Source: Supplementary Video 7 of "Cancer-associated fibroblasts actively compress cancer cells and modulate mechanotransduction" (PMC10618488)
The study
The authors ask how CAFs, which with extracellular matrix form a capsule around tumour cells, interact mechanically with cancer cells, using mouse intestinal tumours and cocultures of patient-xenograft-derived cancer cells and CAFs.

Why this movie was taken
To probe the mechanical state of the tissue by cutting it with a two-photon laser. After a title card there are three panels. Left (in vivo): living tumour slice cut along the boundary between cancer cells and stroma. Centre (in vivo): slice with the stroma cut perpendicular to that boundary. Right (in vitro): coculture with the CAF ring cut. Green: cancer cells (nuclear GFP in slices). Magenta: stroma (membrane tdTomato) or, in vitro, CAFs. White band: ablated area. Dashed cyan: cancer cell outline; solid cyan: measured regions. White arrows: tissue displacement relative to just before the cut; yellow arrows: average per region. Images every 2 s from 10 s before the cut (t = 0), for 50 s. Scale bar 100 µm; scale arrows 1, 1 and 5 µm.

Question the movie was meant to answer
After each cut, do cancer cells and stroma or CAFs move, in which direction relative to the cut, and how far?

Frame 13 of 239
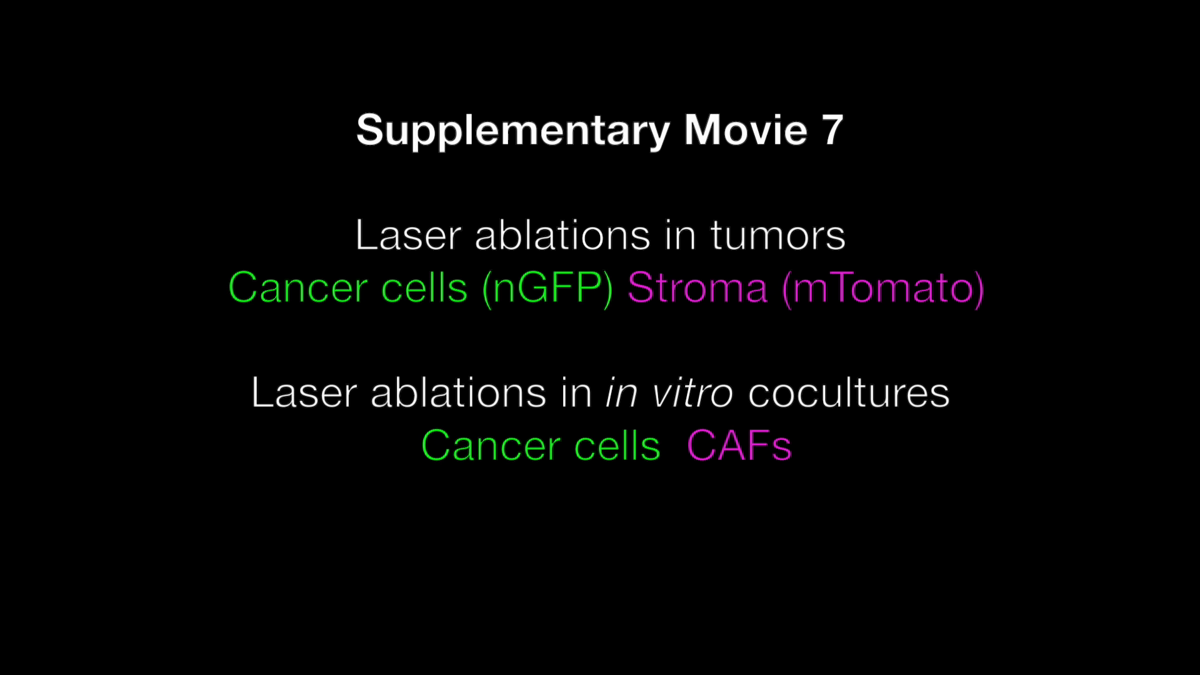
The system is a tumour nest and the stroma that encloses it. Cancer cells, marked in the slices by nuclear GFP, press against one another and grow outward, while CAFs and the matrix they deposit surround them as a capsule, its membranes marked by tdTomato. Fibroblasts of this kind are known from other work to carry actomyosin bundles coupled through adhesions to matrix and to neighbouring cells, so a ring of them could pull along its length and squeeze what it encloses. It could equally be a passive wrapping, stretched by the growing tumour.

Laser cutting tests for stored stress: tissue under tension should retract from the cut within seconds, whereas compressed tissue should expand into the space. The cut along the boundary asks what loads cancer cells and stroma across their interface; the perpendicular cut asks whether stroma is tense along it. The coculture asks whether a CAF ring alone carries such stress. Recoil within seconds mainly reports pre-existing stress, scaled by stiffness and friction, and by itself would not separate active contraction from passive stretch.

No tissue is visible yet: this frame is a title card naming the two preparations, so the mechanical state of the cells is still unknown.

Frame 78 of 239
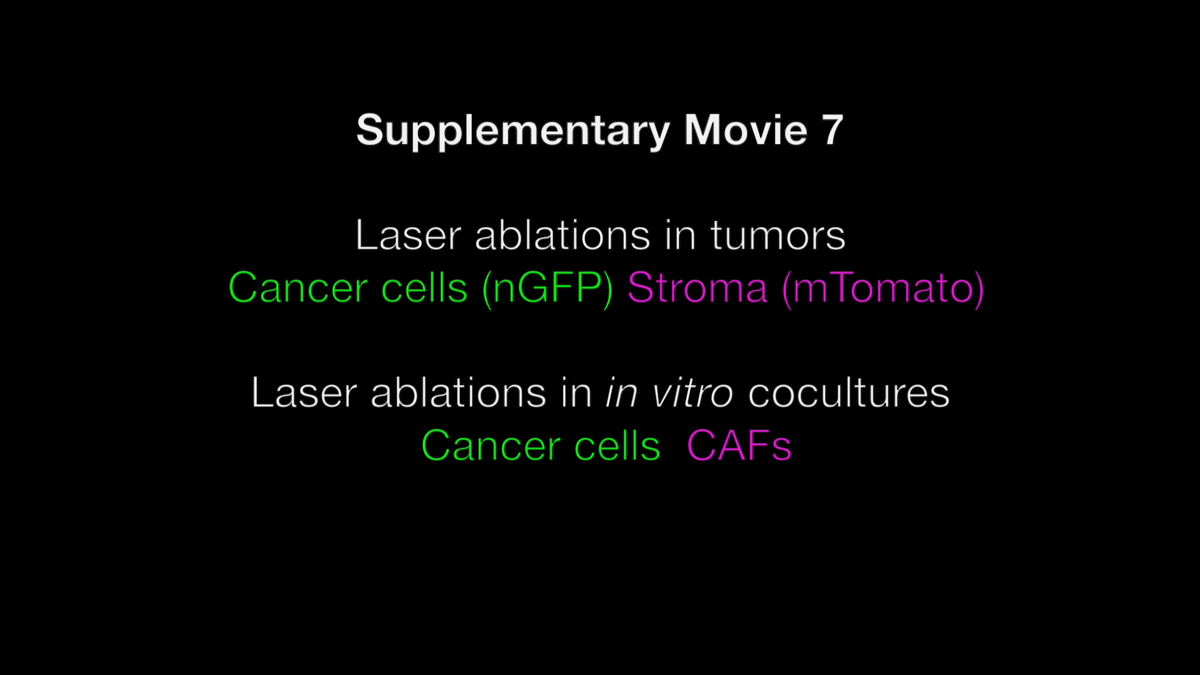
Neither the cancer cells nor the stroma has been shown yet: the title card stays up throughout this interval, so it tells us nothing about whether the capsule is tense or the tumour nest compressed, and both the contracting and the passively stretched capsule remain possible.

When tissue appears, the 10 s before each cut will matter as the baseline. Crawling, matrix remodelling and growth normally take minutes to hours, so cells in an intact, force-balanced tissue should hardly move in that time, and any sudden displacement after the cut can be put down to released stress rather than migration. Slow drift of a living slice would have to be discounted first.

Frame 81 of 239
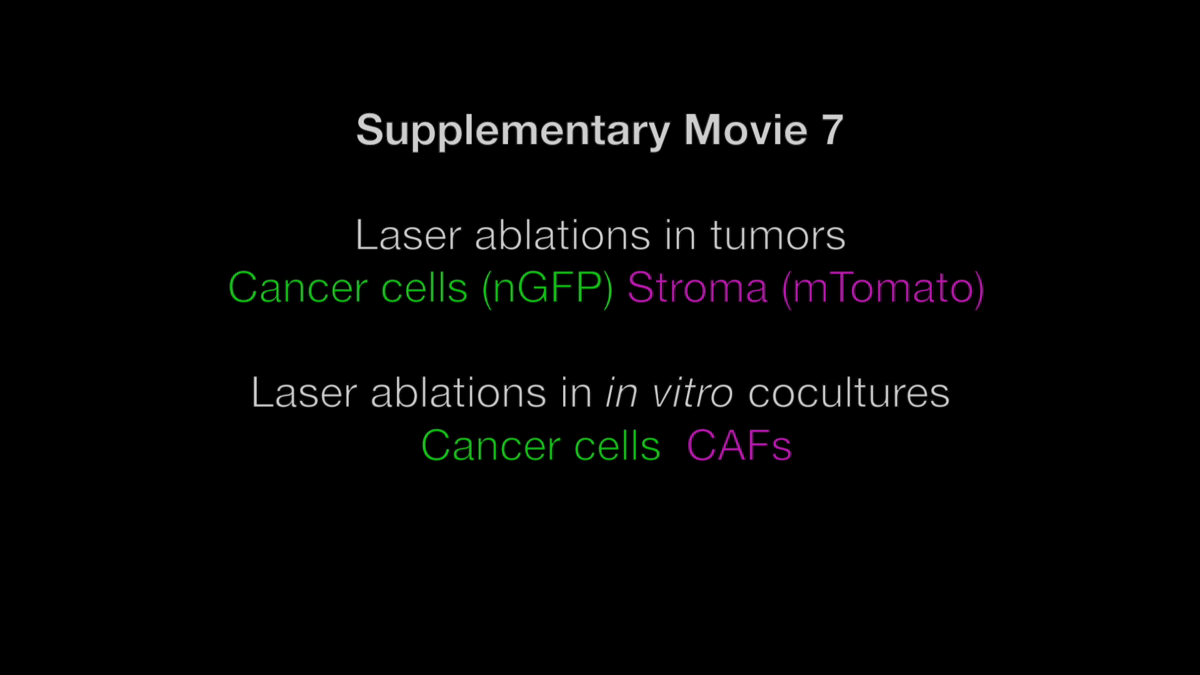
Neither the tumour nests nor their stroma have appeared yet; only the title card is fading, and that dimming is an editing transition, not a loss of GFP or tdTomato signal from cells. The mechanical state of the capsule therefore stays open.

The two preparations about to be shown differ in what can hold stress. In the slice, cancer cells and stroma keep the matrix they built in the animal, but slicing has already released part of any load they carried, so the recoil there probably underestimates the stress in the intact tumour. In the coculture, the CAF ring is intact before the cut but sits on an artificial substrate, whose adhesion and friction will also shape how far it retracts. Displacement sizes should therefore not be read as a direct ranking of stress between the two; the direction of movement is the safer comparison.

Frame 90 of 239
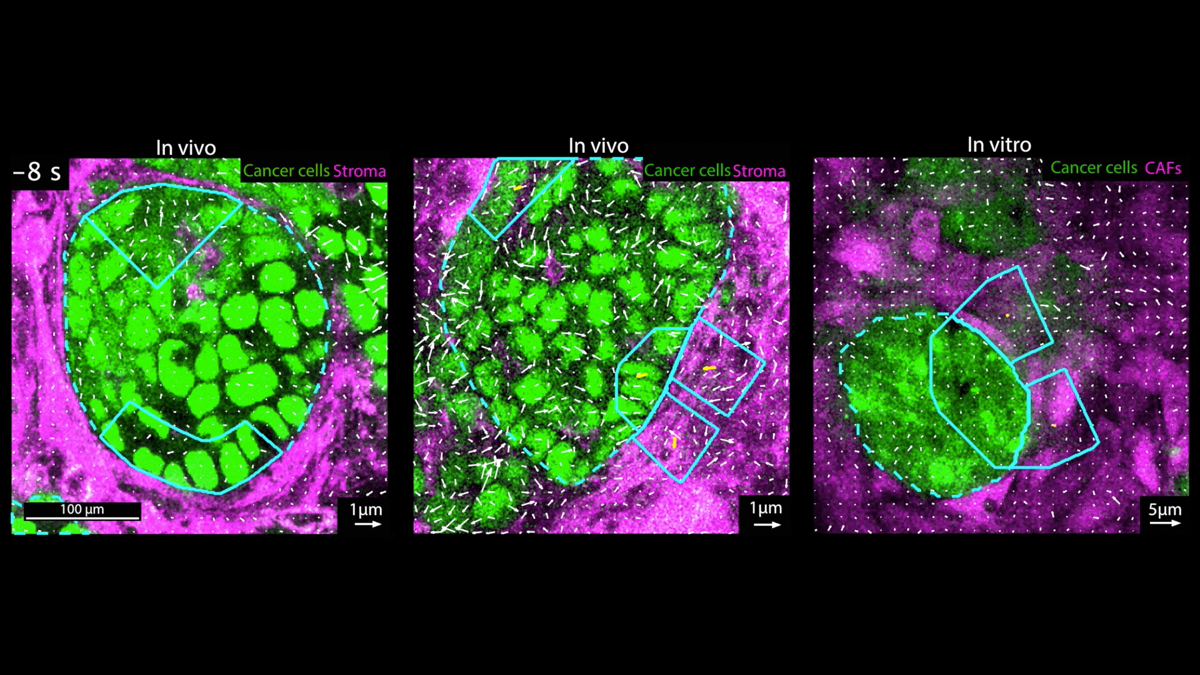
The intact tissue is close to force balance. In the boundary-cut slice and the coculture, cancer cells and stroma or CAFs hardly move 8 s before ablation. The slice awaiting the perpendicular cut is less steady: local displacements approach 1 µm, point in varied directions and average a few tenths of a micrometre in the measured regions. Sample drift, out-of-plane motion or tracking noise probably explains this better than migration, so recoil there must exceed that level and share a direction.

The anatomy fits a capsule. In the first slice, stromal membranes run in strands parallel to the rounded tumour border, an arrangement that could carry tension around the nest. Cancer cells pack against it, and many nuclei along one edge are elongated toward the stroma, as in columnar epithelium. In vitro, CAFs surround a compact cancer cluster. Alignment alone cannot distinguish active contraction from stretching by tumour growth.

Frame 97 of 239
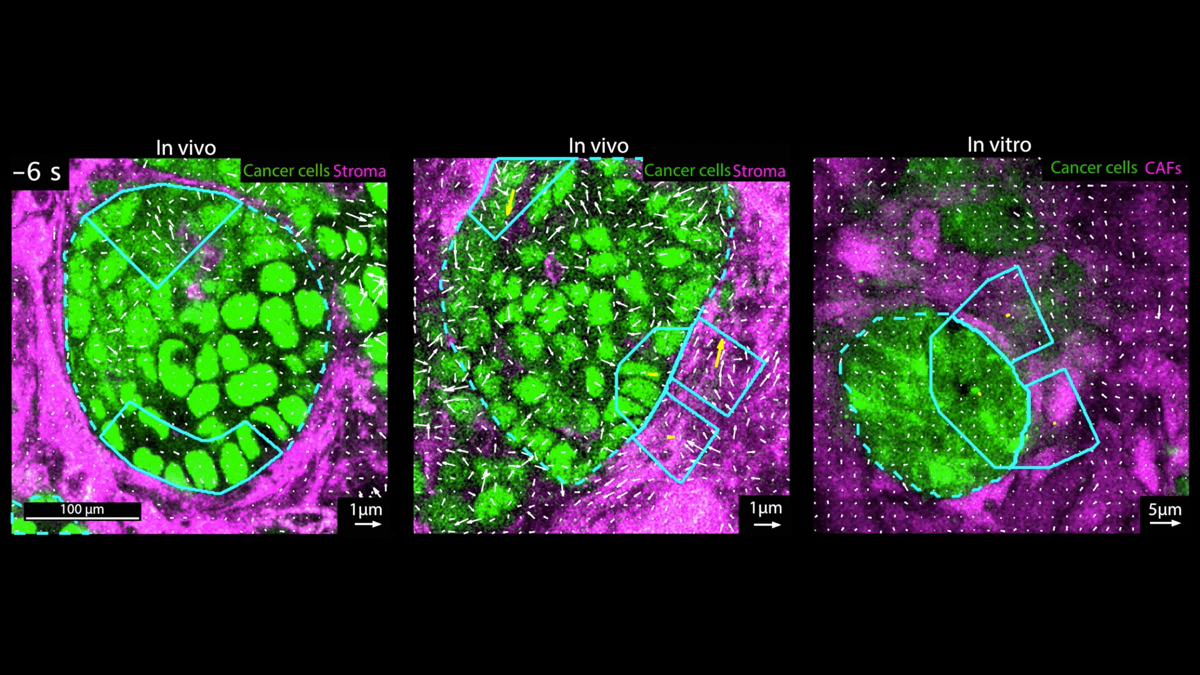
The tissue is still uncut and shows no sustained deformation. Cancer cells and stroma stay nearly still in the measured regions of the boundary-cut slice, and the coculture's regional averages remain far below its 5 µm scale, as expected if its CAF ring is close to force balance.

The slice awaiting the perpendicular cut is less settled. One stromal region now averages about 1 µm along the tumour border, while the neighbouring stroma and adjacent cancer cells show much less and a distant cancer region points roughly the opposite way. These directions differ from those 2 s earlier. Because displacement is referenced to the image just before the cut, such an offset must vanish by then, which suggests jitter, out-of-plane motion or tracking error rather than CAF contraction or migration.

My earlier estimate of a few tenths of a micrometre was too low: regional noise here reaches about 1 µm, so stromal recoil must be larger or persist in a consistent direction.

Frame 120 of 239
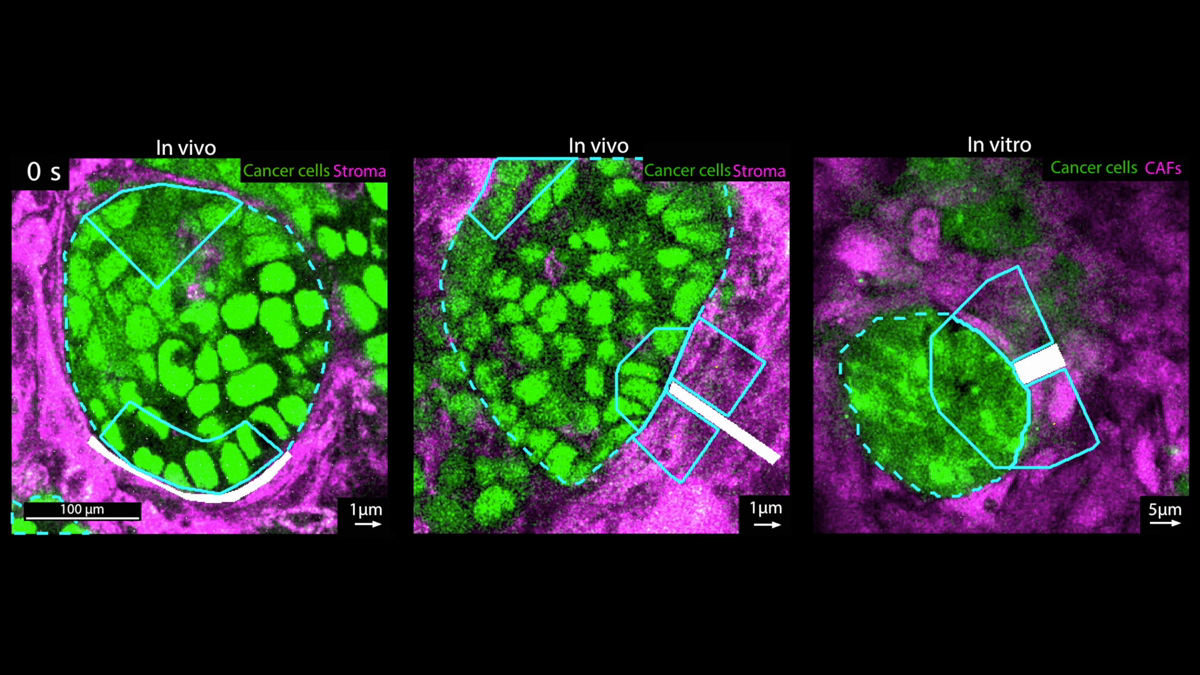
The cut now breaks the tissue's force balance, but its mechanical response is not yet visible. In the first slice, the band follows the stromal border beside the row of elongated cancer nuclei, targeting the link between nest and capsule on one side. In the second, it crosses the stromal strands outward from the tumour border; in vitro, it crosses the CAF ring beside the cancer cluster. If the strands or ring are tense, their two sides should part. If the capsule compresses the nest, cancer cells should move toward the opening.

No displacement arrows are drawn at 0 s, so this frame says nothing about recoil. In the second slice, the stromal regions were still noisy 2 s before the cut: one averaged about 1 µm along the border, its partner about 0.7 µm roughly the other way, and the adjacent cancer cells about 0.7 µm toward the stroma. My suggestion that a persistent direction could identify recoil was too generous, because an error in the shared reference image could persist too. Opposite movement on the two sides is better evidence, but since noise alone can briefly produce it, real recoil must also be larger and last.

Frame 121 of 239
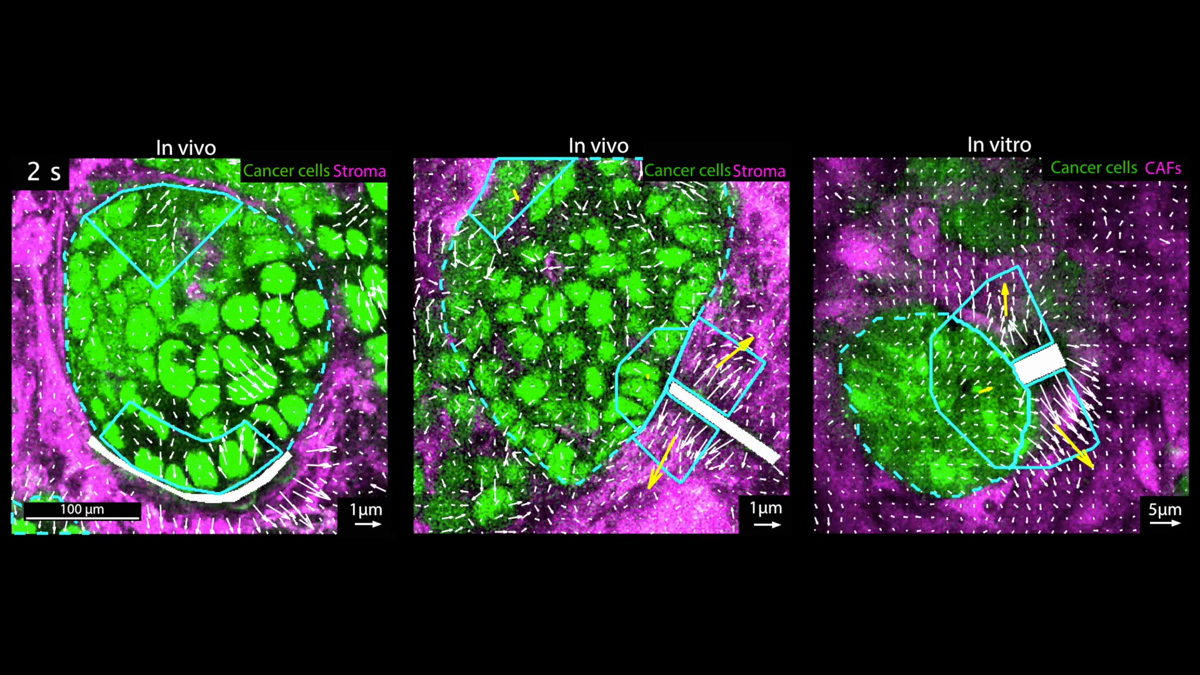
Cutting across the stroma releases tension stored along the tumour border. Within 2 s the stromal regions flanking the perpendicular cut retract in opposite directions, each by about 2 µm on average. That is two to three times the weak divergence seen there just before the cut. The severed CAF ring recoils the same way, by about 5 µm on one side and 9 µm on the other, so CAFs in coculture also build a tensed ring; the neighbouring cancer region shifts by just over 2 µm, toward the gap. Movement this fast is elastic release, not migration, but active contraction and passive stretch both remain possible. Cancer cells beside the perpendicular cut barely shift on average.

The boundary cut opens mainly on its outer side so far. Stroma along the outside of the cut moves outward by roughly 1 µm, most strongly near one end. One deep group of cancer cells has already moved about 0.6 µm or more toward that end, while the marginal row splits: some cells move toward the cut, others inward, so the row has almost no net shift. Decompression of the whole nest is therefore not established; viscous resistance or incomplete separation could delay it.

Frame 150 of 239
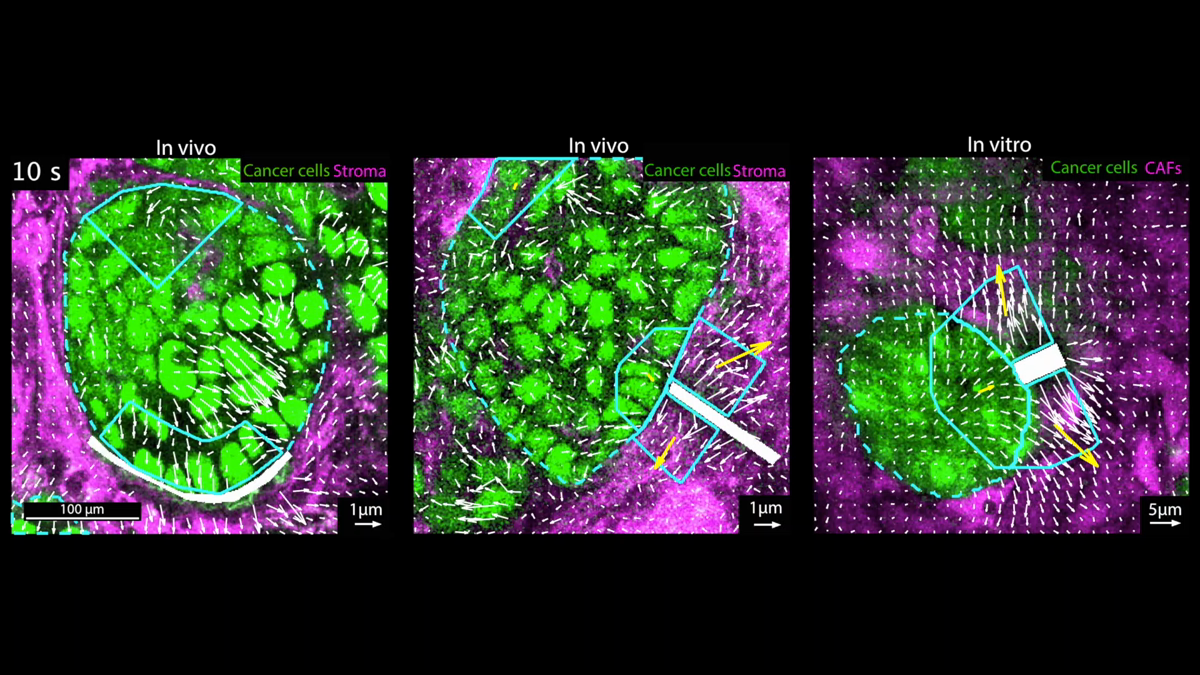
Opening the boundary lets the nest push outward, so it was probably compressed by its capsule. By 10 s, cancer cells behind the cut share a direction toward it, about 1–1.5 µm in the marginal row and roughly 2 µm or more in deeper cells, aimed toward one end of the cut. Movement began in one deep group and spread to its neighbours, while cells at the far pole barely shift, arguing against whole-slice drift. The stroma outside the cut, in contrast, jumped outward within 2 s and has added little since. The capsule side thus recoils like a released elastic sheet, while the nest follows gradually, which suggests viscous resistance.

In the other slice, stromal tension was released mostly within the first 2 s. The stroma flanking the perpendicular cut stays parted, but unevenly: one side averages just over 2 µm, while the other falls back to about 1.4 µm; adjacent cancer cells still show little consistent motion. In vitro, one CAF flank creeps from about 5 to 8.5 µm, the other holds near 10 µm, and cancer cells shift nearly 3 µm toward the gap. Fast recoil followed by creep fits a viscoelastic, tensed ring, but does not establish active contraction.

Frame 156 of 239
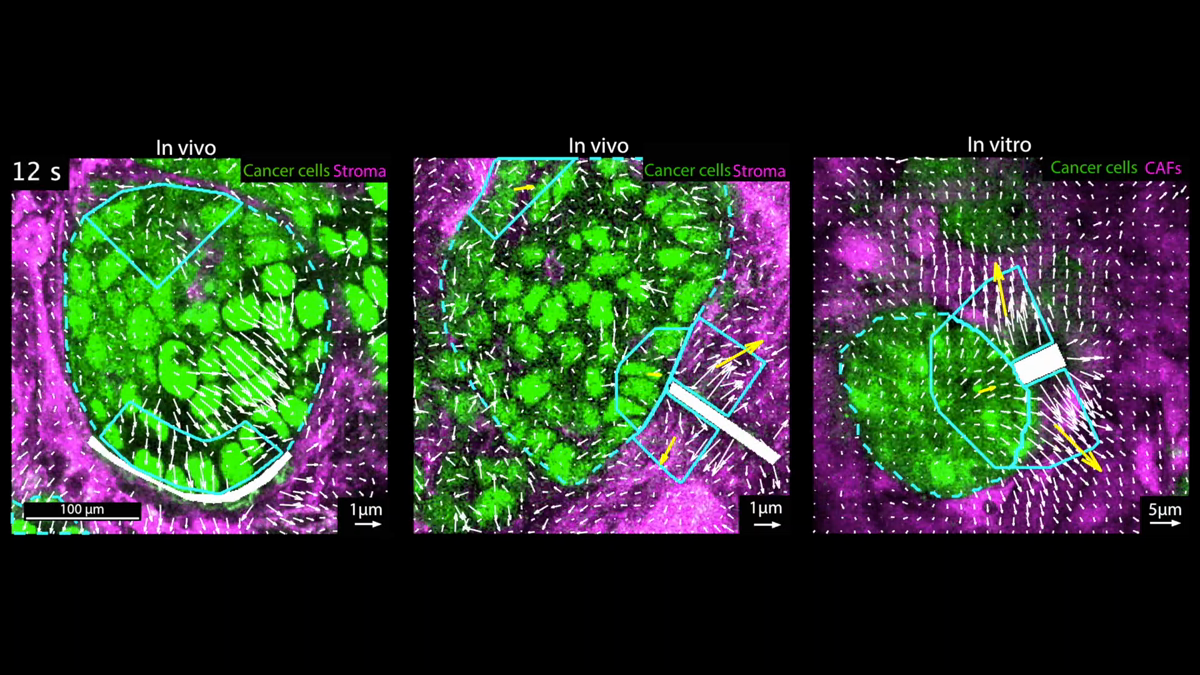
The stress released at the boundary cut is still moving the nest. Cancer cells behind it have gone further toward the opening than at 10 s: the deeper group has shifted by over 2 µm and the marginal row by about 1.4 µm, while the far pole stays comparatively still. This steady creep fits a compressed, viscous nest expanding into the space, with cell–cell adhesion probably transmitting the movement inward.

In vitro, the CAFs on both sides of the cut stay parted, by about 9 and 11 µm, each slightly more than at 10 s. The cancer cells keep a shift of about 3 µm toward the gap, as expected if a tensed ring had been squeezing them.

In the perpendicular-cut slice, the stroma still opens in opposite directions, about 2 µm on one side and just over 1 µm on the other. The cancer averages say less: the region far from the cut jumps to about 0.7 µm in 2 s, while the adjacent region changes direction. That is within the pre-cut noise, so it shows no cancer cell response, and the smaller stromal flank is convincing mainly because it opposes its partner.

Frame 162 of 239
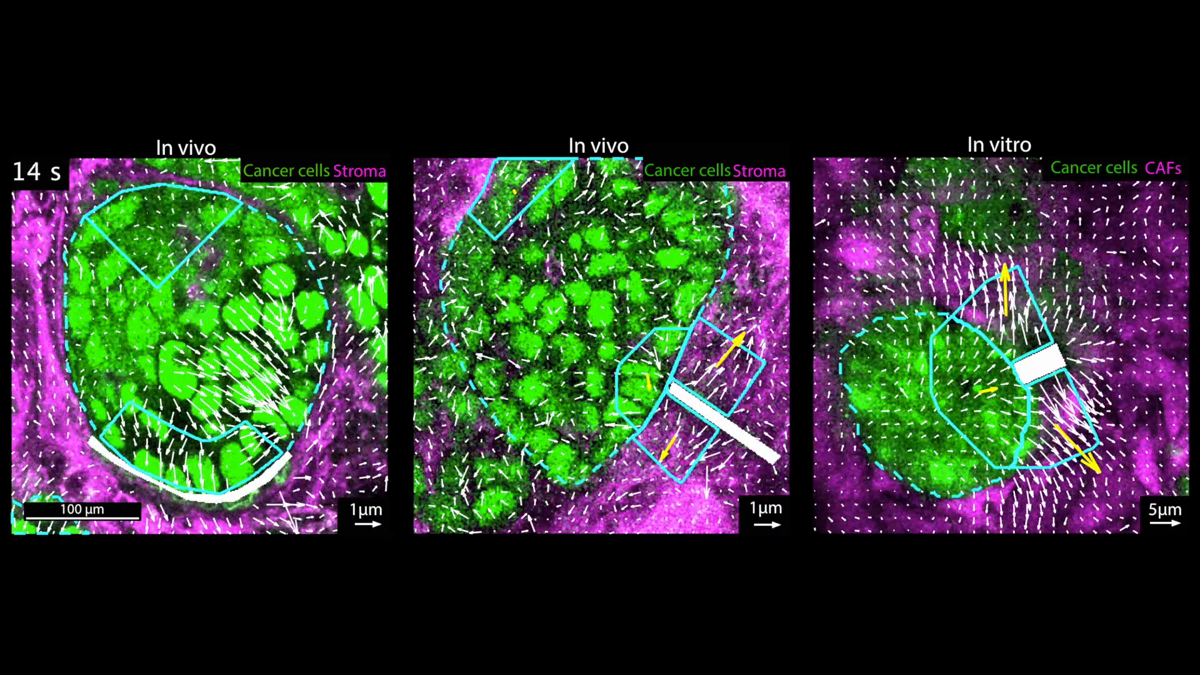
The ring and the cut stroma have released most of their stress, but the nest behind the boundary cut is still giving way. In vitro, the severed CAF flanks stay parted by about 8.5 and 11 µm, with the adjacent cancer cells just over 3 µm toward the gap. The stroma beside the perpendicular cut also remains retracted to both sides, just under 2 µm and about 1 µm. Meanwhile the distant cancer region falls from about 0.7 µm to almost nothing, which suggests that its earlier jump was noise.

Behind the boundary cut, the deeper cancer cells have moved between 1.5 and 3 µm toward the opening and the marginal row about 1.6 µm, slightly more than 2 s ago, while the far pole stays comparatively quiet. Stroma past the cut end points away from it along the border, by roughly half a micrometre. A smaller outward shift was already present there just after the cut, so the severed capsule is probably pulling back along the border. Cancer cells beyond it point a similar way and may be dragged along, but that could be local tissue drift; it needs to persist.

